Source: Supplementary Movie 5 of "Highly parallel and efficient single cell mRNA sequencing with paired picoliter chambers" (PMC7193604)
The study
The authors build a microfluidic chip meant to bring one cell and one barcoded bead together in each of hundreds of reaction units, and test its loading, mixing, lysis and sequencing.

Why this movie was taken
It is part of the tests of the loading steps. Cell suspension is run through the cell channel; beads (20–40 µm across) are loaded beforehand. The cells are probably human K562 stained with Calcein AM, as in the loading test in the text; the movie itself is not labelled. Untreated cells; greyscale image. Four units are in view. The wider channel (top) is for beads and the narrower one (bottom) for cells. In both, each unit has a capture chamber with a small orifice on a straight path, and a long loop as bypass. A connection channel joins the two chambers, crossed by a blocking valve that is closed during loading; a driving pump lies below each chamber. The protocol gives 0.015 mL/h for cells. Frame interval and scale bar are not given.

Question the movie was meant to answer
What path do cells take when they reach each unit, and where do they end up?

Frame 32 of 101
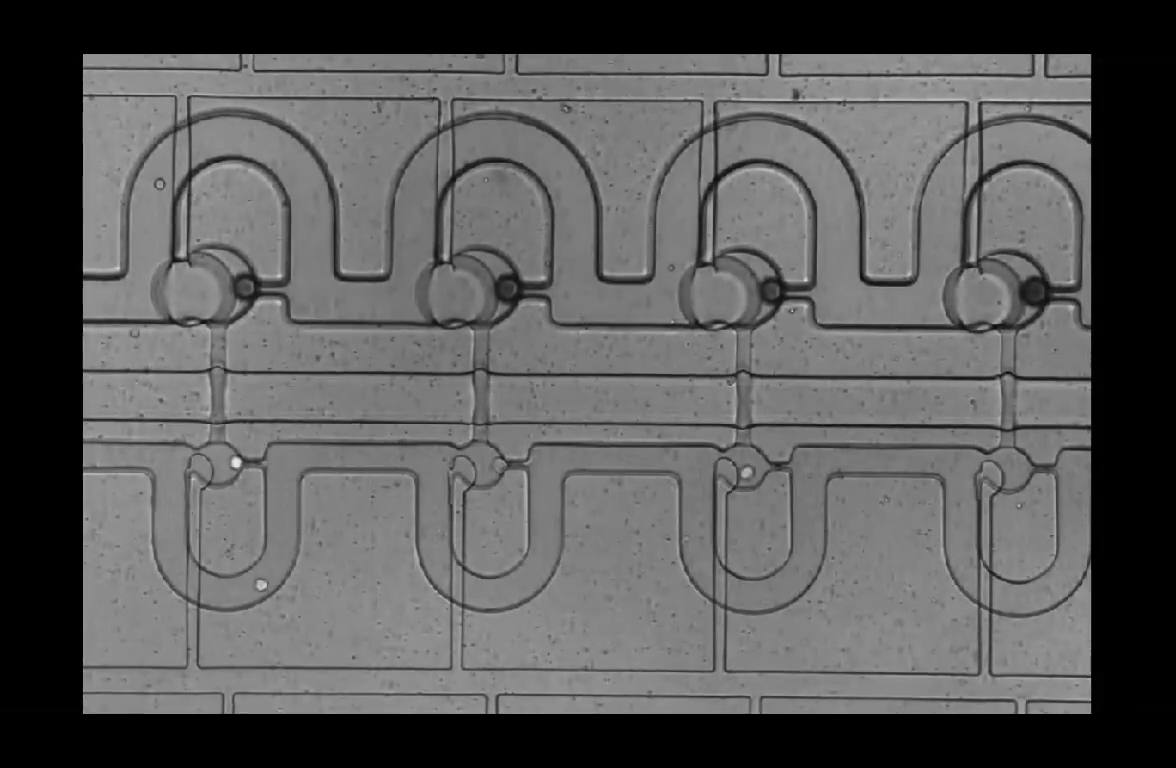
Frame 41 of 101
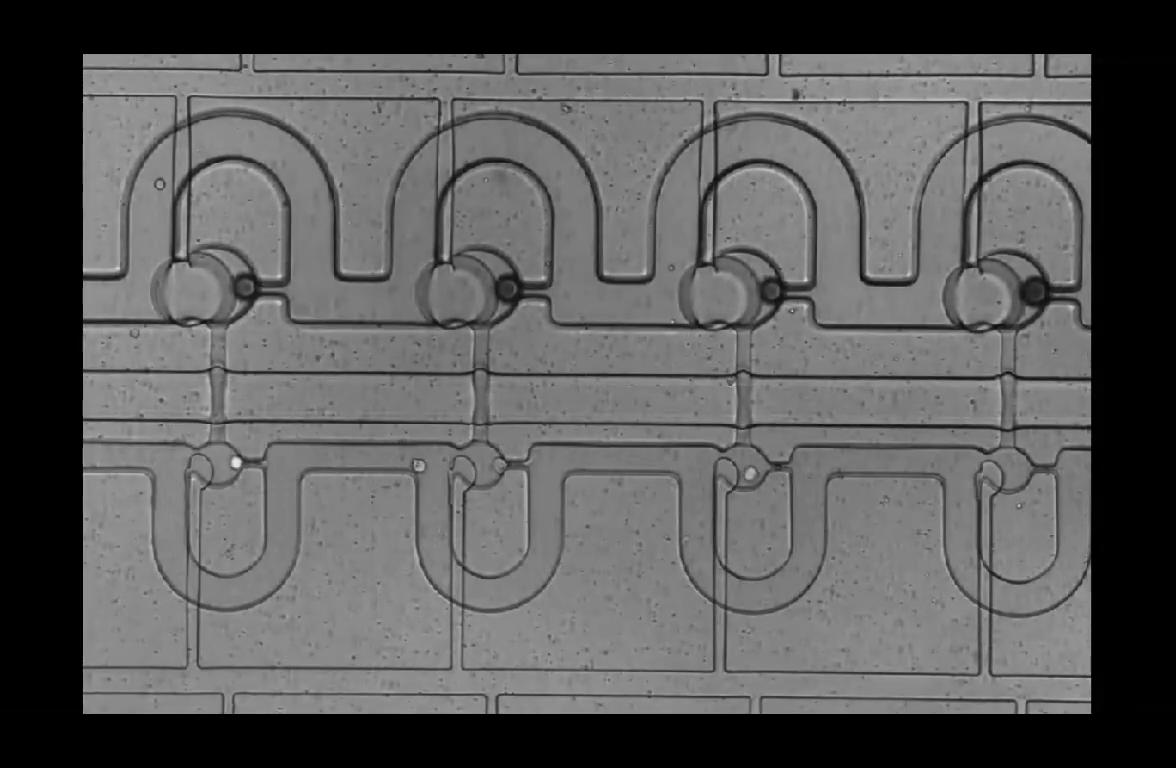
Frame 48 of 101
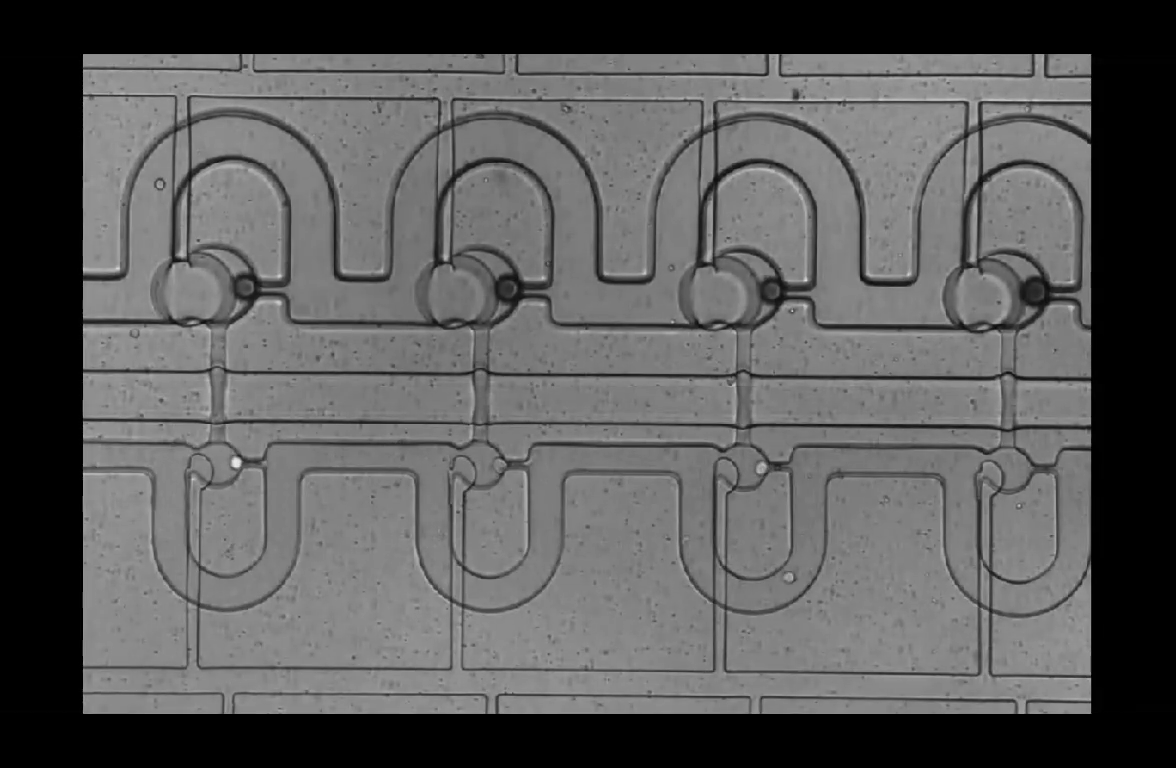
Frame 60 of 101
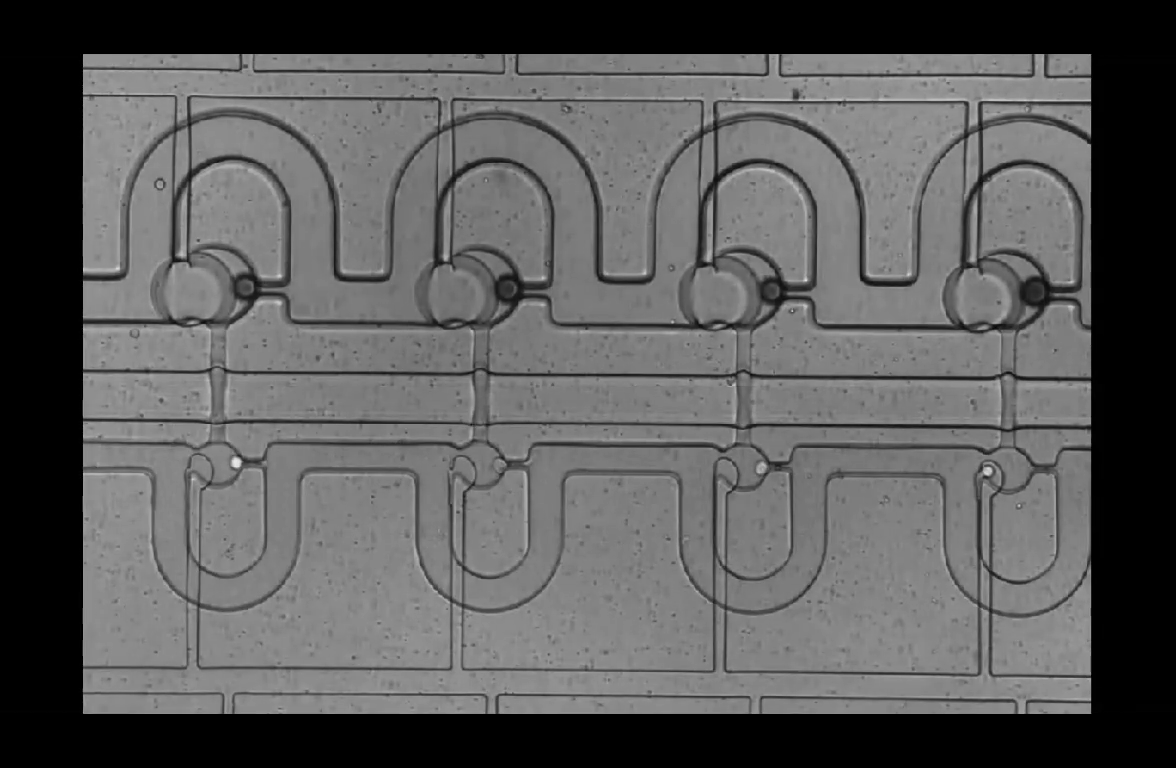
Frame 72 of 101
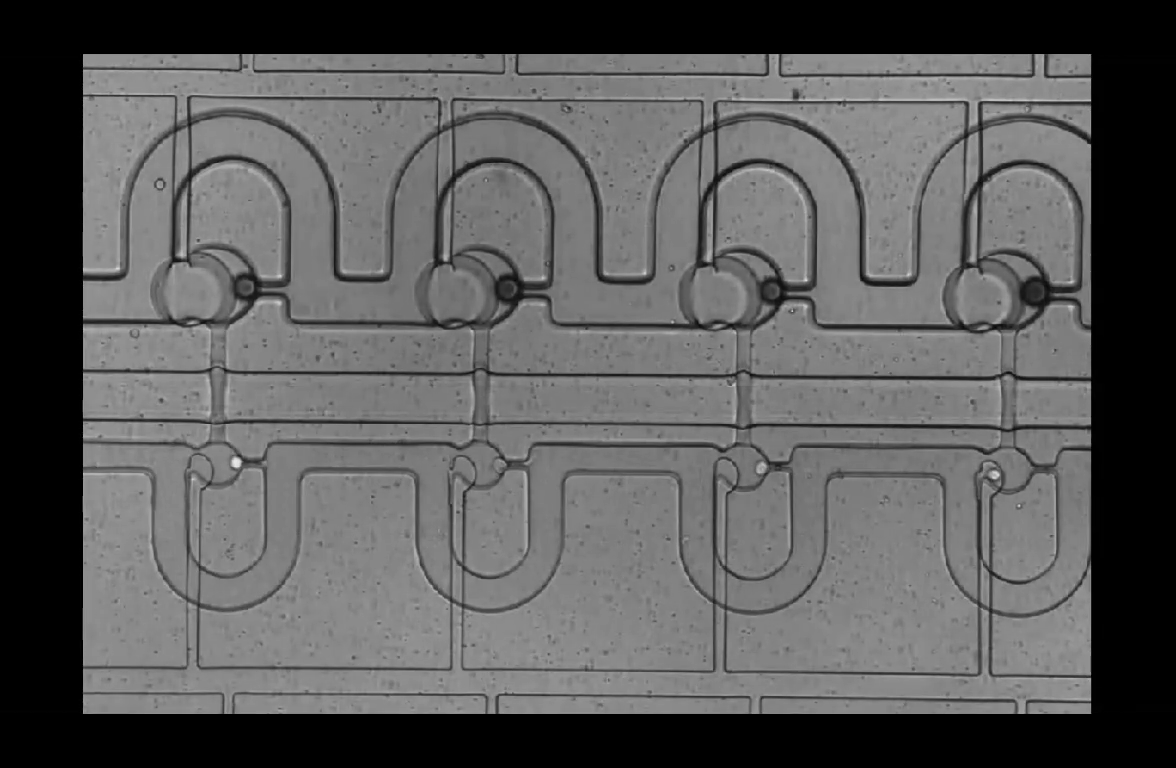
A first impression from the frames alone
Cells enter an empty chamber quickly but then creep to the orifice along the loop-side wall. Both bright cells that entered an empty chamber left the direct line to the orifice, lay near the loop-side wall and moved in fractions of a diameter. The third cell took about 17 frames to seat. The fourth was still unseated at the end, after more than 40 frames. The pale body crossed the second chamber within a few frames. The background treats entry and capture as one event, but here they are separate steps, and the second can be the slow one. During the third cell's delay another cell travelled through most of two units, so a halt in flow cannot explain that delay. Inference: both cells entered on a streamline close to the loop-side wall, perhaps set by their earlier passage through loops, and then sat in slow edge fluid or rolled on the wall or floor. Weak, reversible adhesion is an alternative. Slow seating matters because a cell not yet at the orifice may be lost or displaced when valves and pumps switch.

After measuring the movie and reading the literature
Two cells slowed inside the trap before seating
Two of the three cells seen entering empty traps came in fast and then moved only fractions of a cell width per picture towards the trap's exit; why is untested, though weak flow through the narrow exit, perhaps with surface contact, is the likeliest reason.

In this chip a cell is meant to run into an empty chamber and plug its orifice. Three entries into empty chambers are filmed; two were slow to seat and one was not. The cause could not be tested: there are no tracers in the cell chamber, no inert beads of cell size, no coating control and no frame times.

The third-chamber cell came in at near channel speed, was in mid-chamber by frame 31, then moved only 4, 0 and 4 px between pictures before reaching the orifice at frame 48. In the same pictures a free cell went about two units, so a halted flow is not the reason. The fourth cell slowed from frame 58, in stop-and-go steps, and was still unseated at frame 101. No moving cell is in view after frame 54, so weak flow remains possible for it. Only one cell therefore carries the cell-specific claim.

The frame counts mislead. Pictures are held for three or four frames and three steps look like repeats. Seating took about five picture intervals for cell 3 and at least twelve for cell 4, against about two for the pale body.

The proposed cause, a streamline near the loop-side wall, fares badly. The quick pale body crossed about 6 px below the orifice axis, like slow cell 3. In a depth-averaged flow model the whole chamber is slow when the orifice is narrow, and 8 px off axis costs only about a fifth to a quarter of the speed. The authors' simulation also has a slow chamber and a fast jet in the orifice.

Weak orifice flow is not enough either. Cell 3 was below the slowest modelled speed, whereas the pale body was faster than weak flow predicts, and all three cells entered the straight path. Brushing the floor, membrane or wall is the simplest addition; short-lived adhesion is compatible. Neither is shown.

Beads in Movie 4 seat within about one to three picture intervals, so the delay repeats in 0 of 1 comparable movie; bead, channel and flow rate differ.

The passages read report occupancy, not time to seat. Fig. 1 and some supplementary figures were not opened. The nearest opened paper already has a trapping time set by the resistance ratio; a later K562 chip blocks walls with BSA. What remains is two filmed cells with slow, uneven seating: a small practical point.

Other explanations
1. Lateral streamline or edge fluid near the loop-side wall, set by earlier loops (about 12% as sole cause). For: halos lie near the wall. Against: the pale body was quick at the same +6 px offset, and in the model +8 px costs only about 20-25% of speed in mid-chamber. The pale body's height and size may differ, so this is not a full refutation. The link to earlier loops was not tested.
2. Reversible adhesion alone (about 23%). For: arrest after entry, zero steps, jumps. Against: no rolling or tether can be resolved in held, compressed pictures.
3. Pulsed or weak flow (about 12%, for cell 4 only). No free cell in view after frame 54. Excluded as a full halt for cell 3.
4. Playback artefact as the whole effect (about 3%). Held pictures inflate frame counts, not the ratio to the free cell in the same pictures.
5. Unit-to-unit difference in orifice width or partial blockage (about 5%). Not tested.

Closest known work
Nearest opened: PMC4661846 (passages read), a simulated single-cell trap with loop bypass in which trapping time, up to contact with the trap, falls as the loop/trap resistance ratio rises. Same: entry and contact are separated in time and flow share sets the time. Differs: simulated 5-um yeast cell, no stop-and-go. What is left as new: two filmed cells with an uneven, slow final approach, one of them beside a free-moving cell.
PMC9416254 (passages read): circular structure before a constriction, simulated trajectories, K562 and A549 cells, 3% BSA to reduce adhesion; no seating delay in passages read.
PMC6445139 (passages read): particles assumed to follow streamlines, weak entry at low trap pressure drop; wall interaction neglected.
PMC4928115 (abstract only): tether breaking gives forward micro-jumps in rolling neutrophils; a lead only, ligand-coated system.
PMC7193604 (source, opened): Fig. 2b shows the slow chamber field.

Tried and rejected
Global temporal-median tracking misses cells that sit still, so local empty backgrounds were used. First crops missed the chambers. Entry lane as sole cause: counted against by the pale body (1 of 3 entries). Full flow halt: rejected for cell 3 only. Search for tracers or free cells after frame 54 found none, though the same test finds moving cells earlier. Whether an unseated cell already diverts the next one: untestable, because the chaser passed unit 3 in the same interval (44 to 48) in which cell 3 seated. Loss or displacement of an unseated cell when valves switch: no frame shows it.

